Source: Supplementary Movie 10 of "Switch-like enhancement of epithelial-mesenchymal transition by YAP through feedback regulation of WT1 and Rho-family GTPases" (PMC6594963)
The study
The authors grow sheets of MDCK cells (dog kidney epithelial cells) on flat surfaces or on nanoscale parallel ridges (NRA; 800 nm wide, spaced and high) that imitate aligned matrix fibres. They lift a stencil so the sheet can expand into free space, and test how signalling proteins affect cell movement and sheet integrity.

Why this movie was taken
It tests Merlin, a protein previously linked to Rac1 signalling, together with Rac1, a small GTPase involved in cell migration. All sheets are on NRA. Four panels: top row control cells, bottom row Merlin knockdown (MerlinKD); left column no drug ("Control"), right column the Rac1 inhibitor NSC23766. Phase contrast, no fluorescent marker; background brightness differs between panels. Each panel has cell-free space above and the sheet below; a dashed line lies near the sheet edge in the first frame and stays in place. The printed clock runs from 20 to 360 min, 18 frames, about 20 min apart. Scale bar 100 µm.

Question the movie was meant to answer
Does losing Merlin change how the sheet and its cells move on the ridges, and does any such change depend on Rac1 activity?

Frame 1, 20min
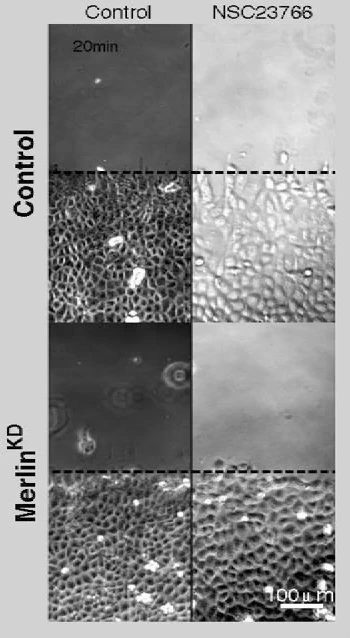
MDCK cells form a cohesive epithelial sheet, held together by cadherin junctions linked to actin, and lifting the stencil gives the marginal cells a free side. Normally, Rac1 drives branched actin at their leading edge, producing lamellipodia that pull on the substrate, while junctions pass that pull to the followers. The ridges add contact guidance, favouring adhesions and movement along their axis. In other work, Merlin restrains Ras and Rac in crowded cells (PMC6756068), and migrating MDCK cells without it still polarise Rac1 but point it away from the group's direction (PMC12377714). Losing it could therefore free protrusion or disorient it; NSC23766, which blocks Rac1 activation by certain exchange factors, tests whether any change needs Rac1.

At 20 min both untreated sheets are packed cobblestones with margins at the line, so Merlin loss has not visibly broken cell contacts. The drug-treated sheets start less evenly. The MerlinKD one has a low group about 20 µm past the line while the rest of its margin lags slightly behind it. The drug-treated control is looser toward its front, with spread or elongated cells, and one strand already sits about 50 µm past the line with a faint rim to about 85 µm. Whether this reflects the drug or a sparser starting sheet cannot be told, but it gives that strand a head start. Some of these cells stretch perpendicular to the margin, suggesting that the ridges run that way. Bright, rounded bodies on the sheets are probably dying, extruded or dividing cells.

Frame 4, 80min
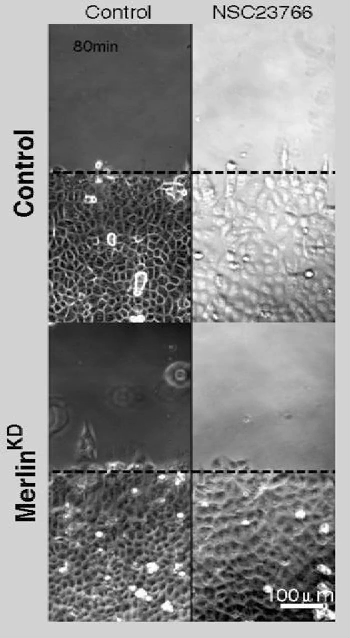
All four sheets are still in the slow start that usually follows release. In other MDCK work, marginal cells need an hour or so to build lamellipodia and adhesions before their pull reaches the followers. Untreated control cells stay tightly packed with their margin almost at the line, and the cells behind hardly move. The untreated MerlinKD margin has pushed about 20 µm past it as an uneven, bright-edged front, probably spreading or ruffling marginal cells, and the first rows behind begin to shift forward by a few micrometres between 60 and 80 min. That would fit less-restrained Rac1, but the lead is too small to attribute to Merlin loss. With NSC23766, the MerlinKD front hardly moves. In drug-treated controls the cell in the forward strand elongates, but the strand's rim stays where it was at 20 min and the sheet behind stays put.

The isolated body ahead of the MerlinKD sheet, which from 40 min shows an internal boundary and so may be two cells, stretches from about 65 to nearly 100 µm long, tapering perpendicular to the margin. This strengthens the inference that the ridges run that way. It was already separate at 20 min, so it is not evidence of lost cohesion.

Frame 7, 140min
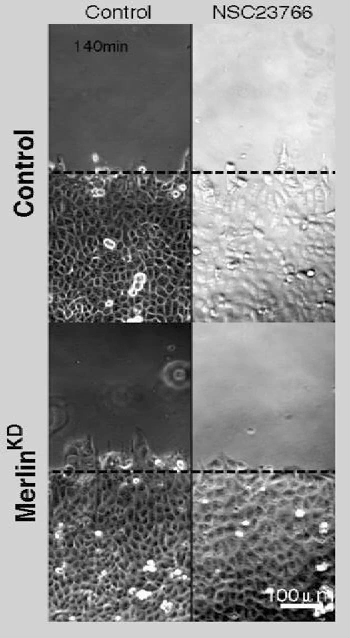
The untreated MerlinKD sheet is now leaving the slow start first. Its marginal cells turn from a ruffled rim into an uneven front, and one stretches into a tapered, leader-like protrusion, its tip roughly 100 µm past the line. Thin, straight lines ahead of the margin run the same way, but they stay at fixed places and some were faintly there at 20 min, so they may belong to the substrate rather than to the cells. The cells behind remain joined, some slightly elongated toward the front, so this is outgrowth without visible loss of cohesion. The isolated spindle shortens by 100 min, broadens into a group with about three outlines by 120 min and meets the advancing margin by 120–140 min. Its elongation was reversible, and it now adds cells to that flank, so part of this front had a head start; the leader-like protrusion arose separately.

Untreated control cells send out only a few narrow protrusions, reaching about 50 µm, while most of the margin stays near the line. With NSC23766, the control barely advances, and in MerlinKD only one low group rises, to a peak about 45 µm past the line. This pattern fits Merlin loss releasing Rac1-driven protrusion that the inhibitor suppresses, but one field per condition and differing starting sheets leave it tentative.

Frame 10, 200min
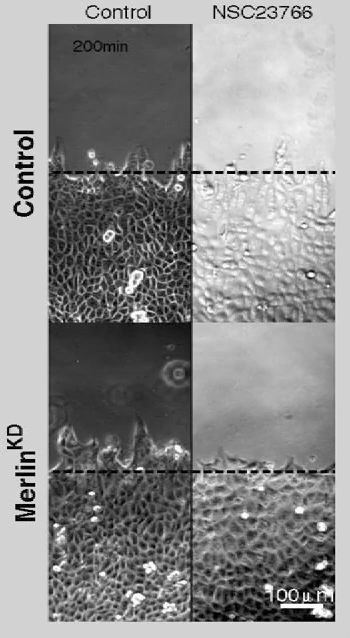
Both untreated sheets now migrate as fingers, and MerlinKD still leads, its margin averaging roughly 65 µm past the line against about 25 µm in the control. Its leader-like protrusion keeps extending along the inferred ridge axis, with the tip now roughly 135 µm past the line. Its base joins the sheet, and neighbouring groups of marginal cells, including the one joined by the formerly isolated cells, also advance together, so the cells still move as a connected epithelium. Between them, the margin curves inward and stays close to the line. In other epithelia, such concave edges often carry a contractile actomyosin cable that holds back protrusion; that is a guess here, since actin is unlabelled.

Untreated control cells have left their slow start too, sending out several tapered fingers separated by lagging margin. Merlin loss is therefore not required for finger formation; it may bring outgrowth earlier or farther. With NSC23766, the control front barely changes and the MerlinKD front gains only a few low peaks, consistent with protrusion needing Rac1 activation in both backgrounds.

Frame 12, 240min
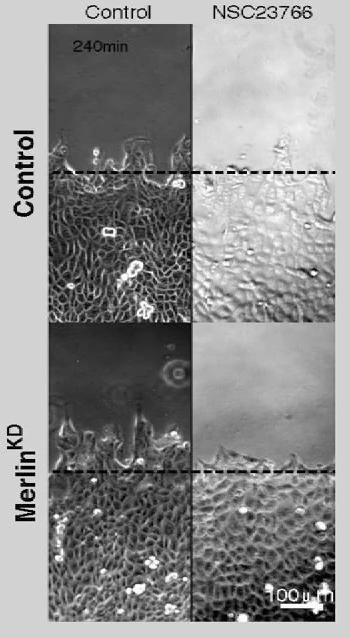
The untreated sheets now build their outgrowths from multiple cells. In the control, the central spike has widened into a blunt column with cell outlines inside and a thin, fan-like rim at its tip, probably a lamellipodium, and has gained roughly 20 µm. In MerlinKD, the long protrusion changes from a taper to a straighter-sided finger along the inferred ridge axis, its faint tip creeping to about 160 µm past the line. Neighbouring cell groups also move outward, yet all stay joined to the sheet. Behind them, MerlinKD followers within about 150 µm of the line speed up to roughly 10–12 µm per 20 min, about twice the control's pace. Followers are probably being drawn forward through junctions while the ridges limit sideways spreading.

The concave MerlinKD margin has barely moved in 40 min, so the finger grows from a held-back edge; this fits a contractile cable but does not show one.

With NSC23766, most of the control front stays nearly still, while the narrow finger it has had since the start gains about 10 µm, to about 95 µm. A low MerlinKD group broadens into a shallow, connected wedge. Inhibition therefore strongly limits outgrowth without abolishing it, perhaps because some Rac1 activity remains or contractility and crowding still push cells out.

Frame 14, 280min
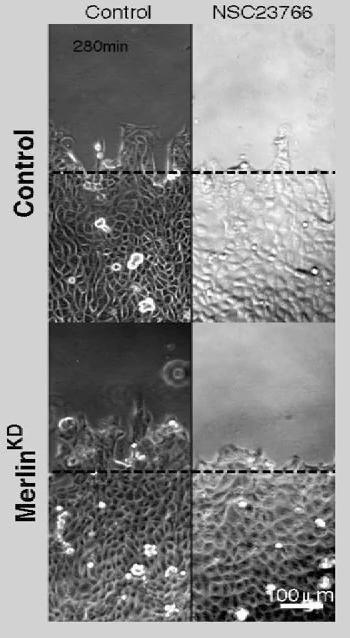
Collective outgrowth now adds breadth as well as length in the untreated sheets. In the control, the central column gains roughly 25 to 30 µm and stays blunt, packed with outlined, joined cells behind a broad rim, so many cells probably share traction rather than trailing one leader. In MerlinKD, the long finger's faint tip reaches about 180 µm past the line while the connected group on its flank also advances. Another lead group loses its paired pointed tips to a bright, rounded edge after 260 min and draws back about 20 µm, suggesting retraction or rounding for division, while a cell beside it starts a new narrow tip. Bright bodies gather at the finger's base; their fate is unclear.

With NSC23766, the MerlinKD wedge fills into a multicellular mound but barely gains reach. The drug-treated control's narrow finger gains about 20 µm, to roughly 115 µm past the line, similar to the untreated column. Much of that reach was there at 20 min, so the strand's length overstates what the cells have achieved under the drug; the more telling difference is that few other marginal cells have advanced.

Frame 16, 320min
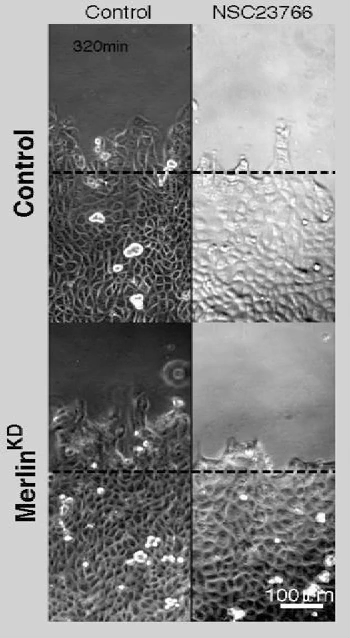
The untreated control sheet is now moving as a broad front and narrowing the gap in reach, but MerlinKD still covers more ground. Control flanking groups have overtaken the central column, reaching about 150 µm past the line against about 130 µm, and joined cells are filling the bay beside it. In MerlinKD, the long finger's tip has nearly stalled at about 180 µm, while its flanking groups catch up. The margin averages roughly 140 to 145 µm past the line in MerlinKD and 95 to 100 µm in the control. The MerlinKD group that rounded its edge is advancing again, and the narrow tip beside it has grown level with the long finger, so the retreat was temporary and leadership passed to a neighbour.

Bright bodies about 200 µm behind the MerlinKD margin shift forward roughly 20 to 30 µm, and the cell pattern around them moves at the same pace, so followers there really are moving, probably pulled through intact junctions. Control followers move about 20 µm. In the drug-treated sheets the cells shift about 8 to 15 µm.

With NSC23766, the control finger gains about 15 µm, a single low outgrowth and a broader multicellular one appear beside it, and a curved edge enters from the side, probably an outgrowth outside the field. The MerlinKD mound sharpens beside a smooth concave edge, and the part of the margin that lagged at the start moves about 30 µm past the line. Inhibition still slows expansion in both backgrounds without abolishing it.

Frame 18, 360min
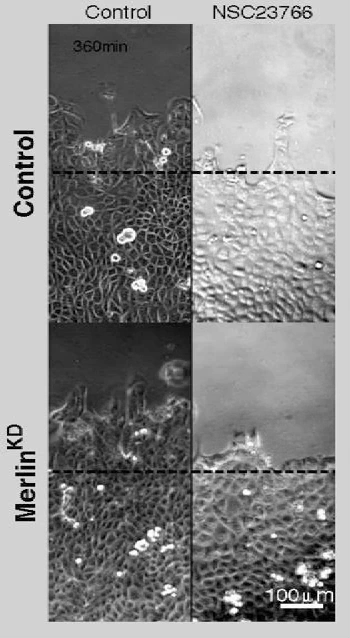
By 360 min, both untreated sheets are still expanding through fingers and moving followers. In the control, a marginal cell's fan surges about 50 µm after 340 min, to about 190 µm past the line, trailing a thin, faint stalk toward the sheet. It is probably a lamellipodium drawn out along a ridge, though the cell could be starting to separate. It is not alone: broad, connected flanks on both sides reach about 175 µm. In MerlinKD, the long finger resumes, gaining about 25 to 30 µm to roughly 205 µm, so its near-stall was a pause, and a second finger almost matches it. Followers deep in both sheets ride forward about 25 to 30 µm, suggesting that pull still reaches them without Merlin. The control has only now reached the pace MerlinKD followers held from about 240 min.

With NSC23766, the MerlinKD mound gains only about 15 µm and followers move about 10 to 17 µm in both sheets. In the control, the finger creeps ahead and the broader outgrowth beside it rises to about 55 µm, but the small low one collapses and nearby margin bows about 25 µm behind the line, perhaps because contractility outweighs weak protrusion. Rac1 inhibition thus restrains expansion with or without Merlin. Without the drug, MerlinKD has covered more ground, its margin averaging roughly 25 to 50 µm farther than the control's; the farthest tips alone understate that.

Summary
These MDCK sheets expand when marginal cells protrude and pull on the ridged substrate while junctions carry that pull to the followers; Rac1 normally powers the protrusion. At 20 min untreated margins lay at the line, but the drug-treated control already had a strand about 85 µm ahead. Untreated MerlinKD cells left the slow start first, by about 140 min. Control cells formed fingers by 200 min, which thickened into columns and then a broad front. The farthest tips ended similar, about 190 µm in control and 205 µm in MerlinKD, yet the MerlinKD margin as a whole stayed ahead: about 65 against 25 µm past the line at 200 min, 140–145 against 95–100 µm at 320 min, and still 25–50 µm ahead at 360 min. Followers starting 60–160 µm behind the line moved about 125 µm in MerlinKD and 80 µm in control. Both sheets remained largely continuous, although one control tip hung on by a thin stalk. With NSC23766, most of the margin lagged: the control's early strand reached about 140 µm and a late outgrowth about 55 µm, and MerlinKD formed one mound of about 100 µm. Straight outgrowths perpendicular to the margin suggest that the ridges guided movement.

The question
The movie answers partly. MerlinKD cells started earlier, moved more followers and covered more ground while staying joined; the control narrowed the gap late, so an earlier start may explain much of the difference. NSC23766 clearly restrained the MerlinKD front (compare 240–360 min), so its outgrowth probably needs Rac1 activation. The drug also restrained control cells, so this does not show that Rac1 acts specifically downstream of Merlin. In another MDCK study, cells lacking Merlin kept Rac1 polarity but pointed it away from the group's direction (PMC12377714); ridges may supply that direction here, which is a guess. One field per condition, unequal starting sheets, an isolated body that joined the MerlinKD front, and no Rac1 activity readout prevent a firm answer.

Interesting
First, followers are mobilised from front to back. In untreated MerlinKD, cells near the margin are moving by 60–100 min, but those 260–360 µm behind the line only after about 220 min, as expected if pull spreads through junctions. I am fairly sure of the delay, less sure of its cause; traction microscopy, with and without junction blockade, would test it.

Second, in the drug-treated control, followers still move forward about 50–60 µm while the margin gains only about 20 µm on average. Its front changes from loose, elongated cells to a tighter sheet with smooth concave edges. Followers may be filling a sparse front that cannot protrude, or contractility may dominate once Rac1 is inhibited. I am fairly confident of the movement, but not of the cause; density-matched sheets, myosin imaging and ROCK inhibition would help.

Third, an isolated MerlinKD body, perhaps two cells, elongates by 80 min, shortens by 100 min and joins the sheet by 120–140 min. Ridge-guided elongation may be reversible and independent of the sheet. The shape change is clear, but this is one case; tracking many single cells on ridged and flat surfaces, with and without Merlin, would test it.

